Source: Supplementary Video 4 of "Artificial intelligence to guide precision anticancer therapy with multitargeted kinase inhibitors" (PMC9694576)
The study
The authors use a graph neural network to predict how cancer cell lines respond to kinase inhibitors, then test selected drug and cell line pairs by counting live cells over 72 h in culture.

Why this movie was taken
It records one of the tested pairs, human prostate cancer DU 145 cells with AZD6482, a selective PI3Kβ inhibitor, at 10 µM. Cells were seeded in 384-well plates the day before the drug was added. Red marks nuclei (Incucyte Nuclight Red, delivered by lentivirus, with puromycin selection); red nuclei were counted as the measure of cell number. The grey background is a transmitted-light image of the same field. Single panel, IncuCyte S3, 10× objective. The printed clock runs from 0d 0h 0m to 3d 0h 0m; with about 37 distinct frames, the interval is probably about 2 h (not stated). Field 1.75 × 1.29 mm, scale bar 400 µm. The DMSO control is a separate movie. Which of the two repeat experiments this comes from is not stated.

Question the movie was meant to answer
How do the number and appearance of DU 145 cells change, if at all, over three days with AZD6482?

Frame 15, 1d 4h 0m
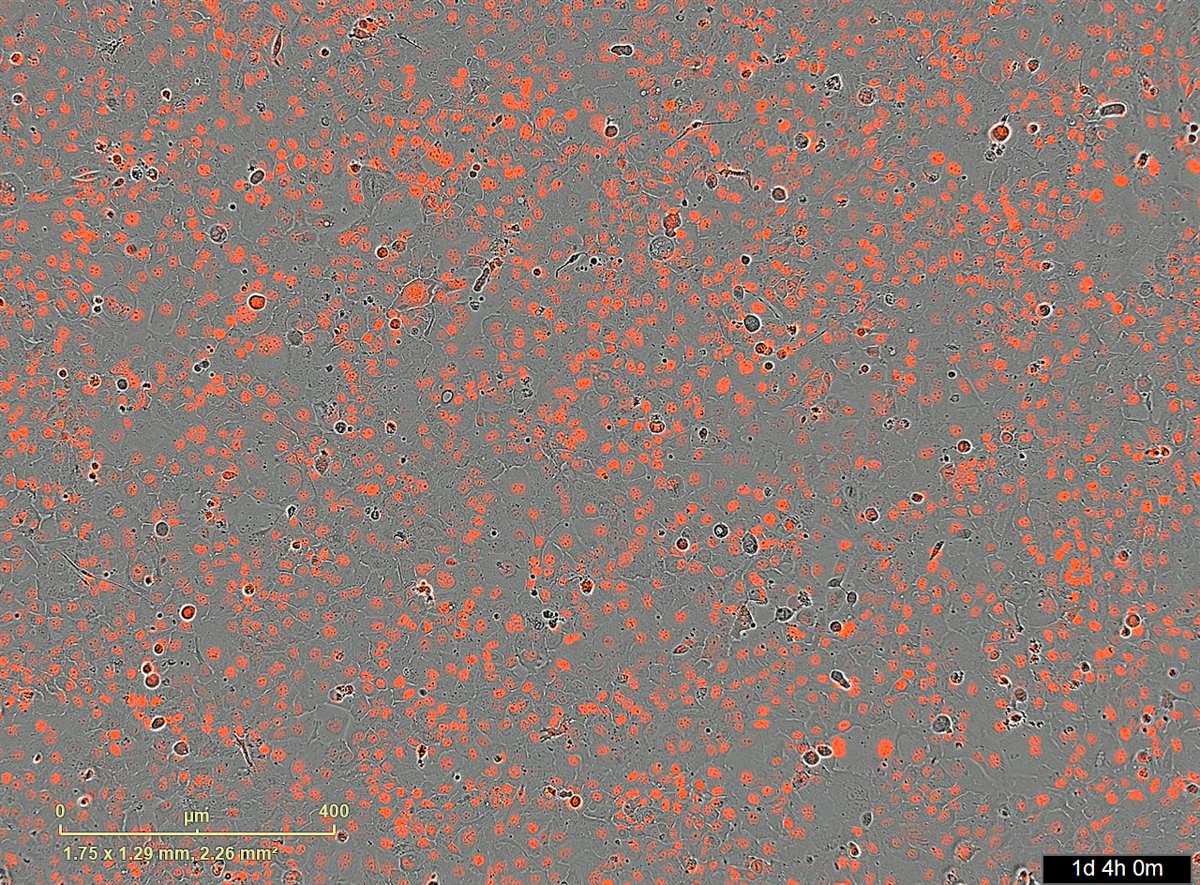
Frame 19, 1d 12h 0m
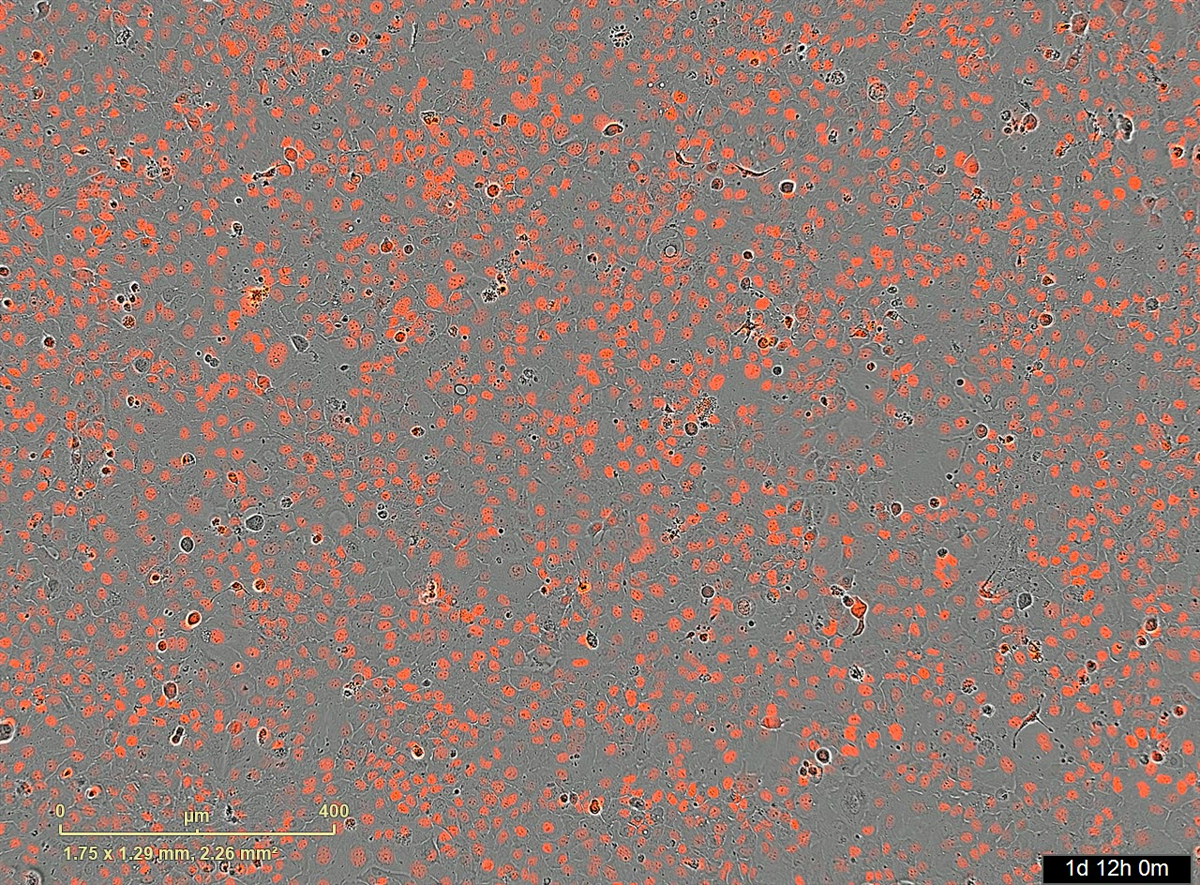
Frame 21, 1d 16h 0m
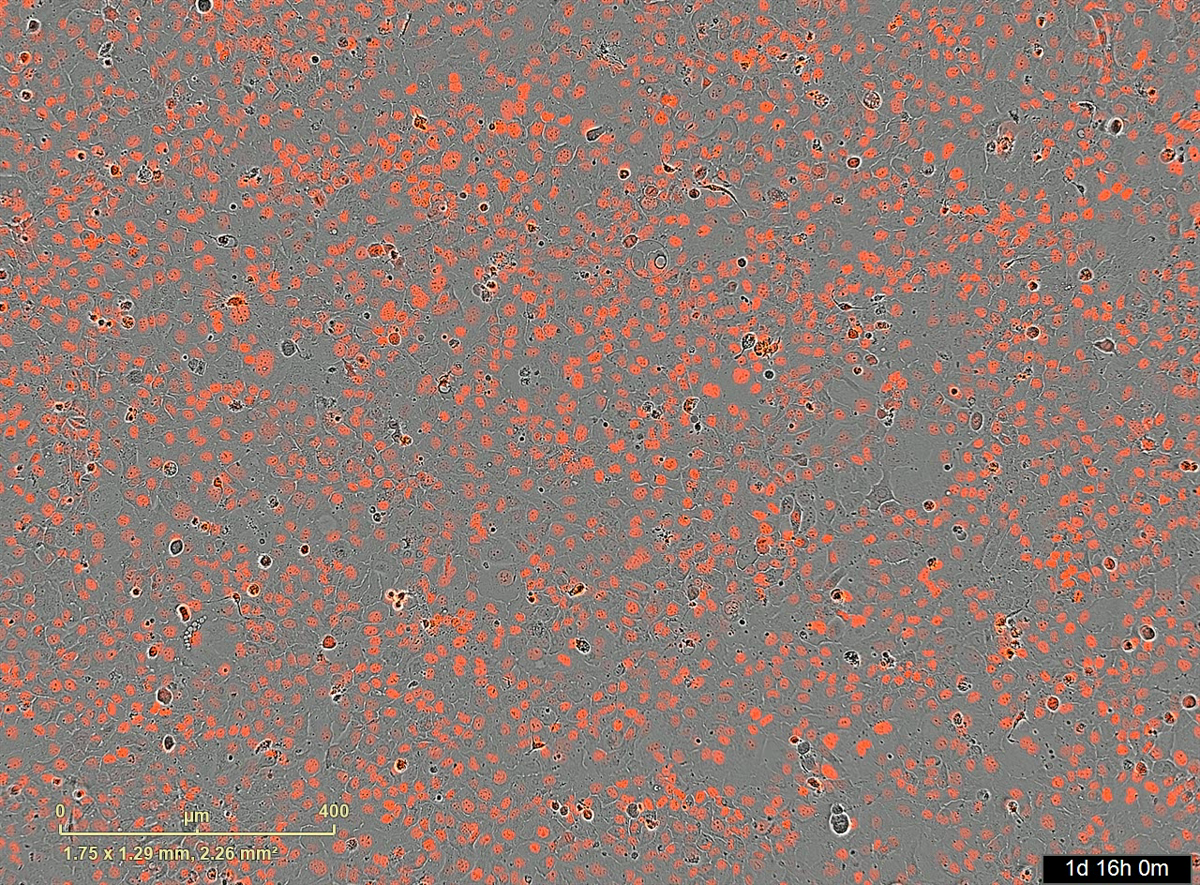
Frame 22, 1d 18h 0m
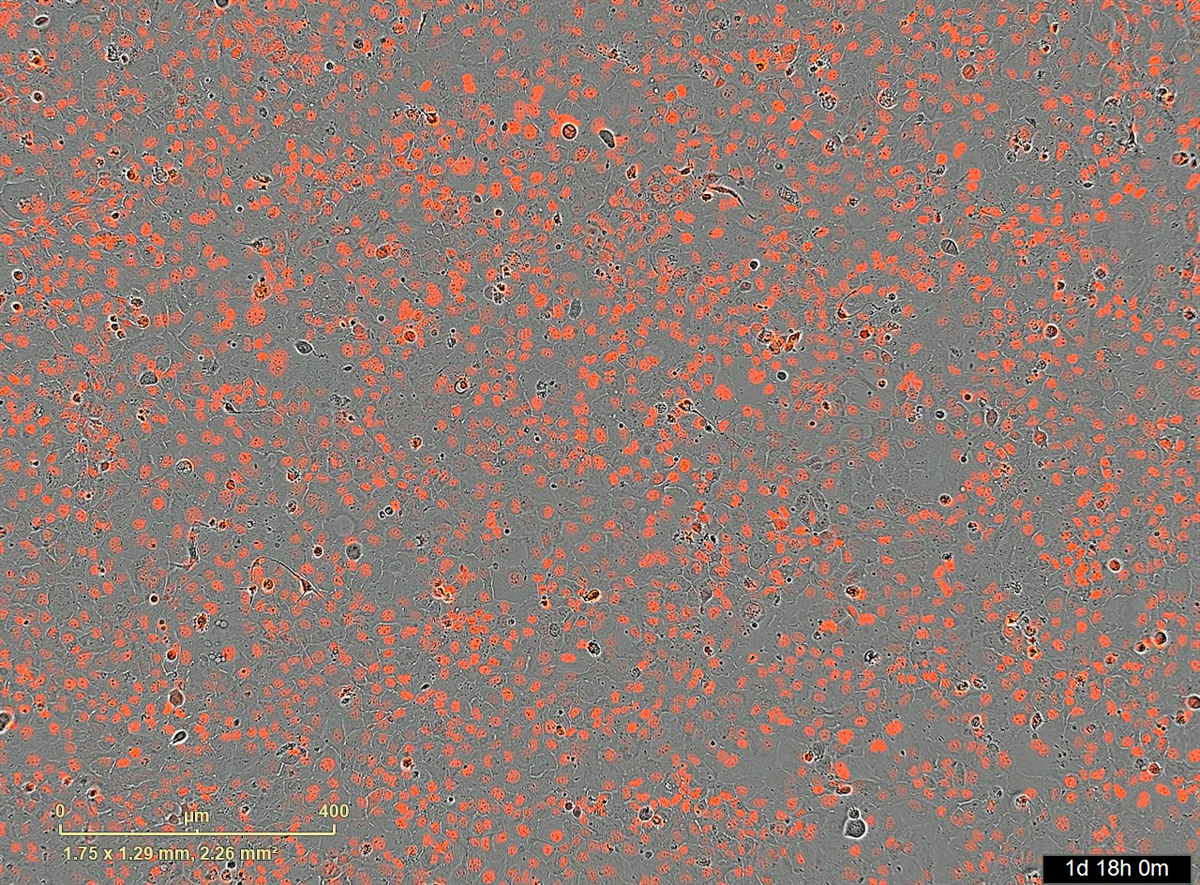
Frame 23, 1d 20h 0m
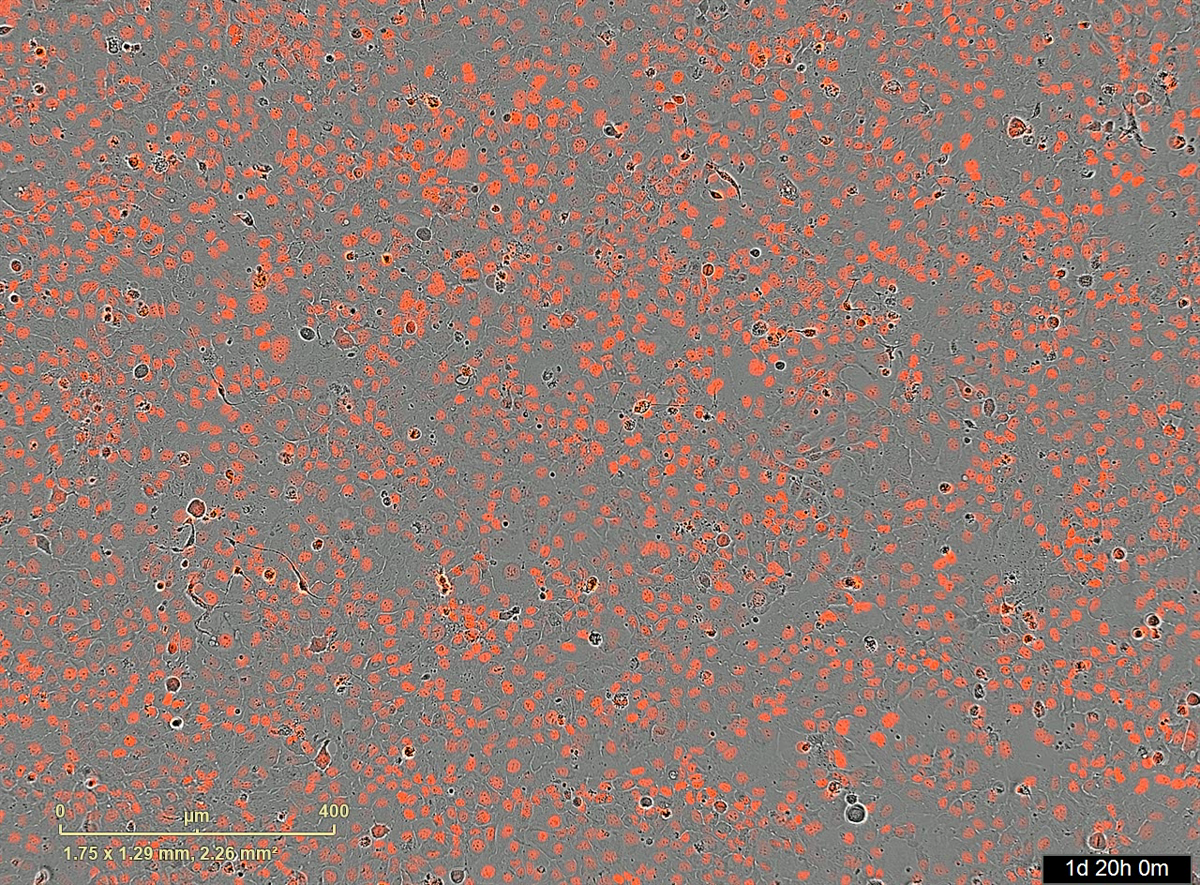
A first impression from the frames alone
A dark, poorly labelled rounded cell appears to sit for about 30 h, then elongate before it collapses. Frames: a dark rounded body with little Nuclight holds nearly the same place in every frame from about 0d 22h to 2d 2h. It becomes a spindle at 2d 4h, is lower and fainter at 2d 6h, is a ragged, spiky body at 2d 8h, and is debris from 2d 10h. Earlier notes treated such static unlabelled rounded cells as probably dead or dying. Inference: if this is one cell, it was still alive and able to change shape after more than a day of rounding. It could be a dormant or weakly attached cell, or a live cell that the Nuclight count never included. Identity rests on position at 2 h steps.

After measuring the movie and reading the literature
Rounded cell changes shape after its label fades
One shrunken, rounded cancer cell was followed for about 42 hours while its weak red label faded to nothing, and it still changed shape, stretched and thinned before breaking up, which suggests, without a death stain to prove it, that it was alive after the label had gone.

No death dye, DNA marker or faster imaging exists for this movie, and the one numerical test of life did not help: the body's patch correlation lay within the range of 15 small static bodies. What follows rests on visible form in one cell.

That cell sits beside a flat cell with a giant nucleus. The first reader saw an unlabelled rounded body that waited about 30 h, then stretched and collapsed. The sequence is real. After stage jitter was removed, it can be followed without a gap from 12 h to 54 h, ten hours earlier than reported.

Two details change the meaning. The cell was never a fixed sphere: it began as a tapered spindle, rounded, became flatter and grey from about 24 h, grew points and tails, stretched to about 32 by 15 um at 52 h, thinned at 54 h, was spiky at 56 h and debris from 58 h. It was also not unlabelled. Weak red at 12 h faded to background by about 30-40 h, while none of 31 tracked flat nuclei lost half their red. So shape change continued after the label had gone. I infer that it was alive then (about 75%). It was not a dormant survivor, since it ended as debris.

How common is this? Among long-lived rounded bodies, 11 lost half their red and none gained in this movie; 13 fell and 2 rose in DMSO; but 3 fell and 4 rose in XMD8-92. Fading is therefore not shown for all DU 145 conditions. It is not unique to AZD6482, and single fields allow no comparison of rates. Most bodies only dimmed: this cell is one of two in its movie that began red and ended near background. After half fading, 10 of 11, 6 of 13 and 2 of 3 bodies were elongated at some point, without a dead-body control.

The cause is untested. A failed or prolonged division followed by partial re-flattening and death leads at about 40%; several similar bodies start as flat labelled cells that suddenly round, and long arrest with silenced transcription is known under a Kinesin-5 inhibitor (PMC3006339). Slow death of a detached interphase cell is close behind at about 30%. A fragment shed by the dividing giant neighbour is possible, but its birth falls between frames.

The source paper counts red nuclei only and does not describe this. The point kept is narrow: in 1 cell, loss of the red label came before the last shape changes, so faded red alone should not be read as death. A DNA dye and a death dye at 5-10 min intervals would decide.

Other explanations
1. Slow death or anoikis of an interphase cell making no new label (about 30%). For: small size, steady label loss, breakup; elongated bodies elsewhere also break up soon after. Against: re-flattening and tails. Not separable here.
2. Anucleate or micronucleate piece from division of the neighbouring giant two-nucleus cell (about 10%). For: that cell contracts and rounds at frames 5-6 and two large nuclei plus this body are near at frame 7; the body holds about 7% of their summed red. Against: birth unseen, other weak cells nearby, centre-peaked red.
3. Already-dead body moved passively, or swapped for another cell before frame 27 (about 15%). For: 2 h steps, no death dye, correlation within the static range. Against: no gap in occupancy; tails, flattening, spindle.
4. Never-labelled or dormant survivor (about 5%). Against: clear red at 12 h, debris at the end.
5. Bleaching, defocus or drift: rejected for this cell; flat nuclei 0 of 31 halved, and a rounded neighbour stays bright.

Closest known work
Nearest opened: PMC3006339 (passages): cells held rounded for many hours, then dying or slipping back, with transcription silenced. Left as new: only this single example of label fading to background with later shape change in DU 145; no new mechanism. Other opened: PMC11187114, detached breast cancer cells stay viable and re-attach, different drug and lines, no single-cell label; PMC12832742, PI3K inhibition alters death timing of KSP-arrested HeLa, not DU 145; PMC9957731, unequal divisions of polyploid giant cells, no match for an anucleate piece; PMC7500557, enucleated cells, no match on survival terms. Opening text only: PMC5841308, BKM120 and mitotic arrest in lymphoma; PMC12341899, movement of enucleated cells. Searches for nuclear-label loss before death found no direct match; that label-based counts can miss cells is general knowledge.

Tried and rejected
Patch correlation as proof of life: not supportive. Fading as a general feature of DU 145 rounded cells: withdrawn, XMD8-92 shows 3 fell and 4 rose. Drug effect: not claimed; faded tracks AZD versus DMSO p = 0.14, AZD versus XMD p = 0.006, one field each, tracks not independent, tracker can swap neighbours. Flat-nucleus control is thin outside this movie (3 in DMSO, 7 in XMD; 0 halved) and keeps only nuclei that stay detectable. Link to the giant cell's division: unresolved. 'Never labelled' rejected; whether the counting software scored the weak early red is unknown. Drift and duplicate frames rejected.

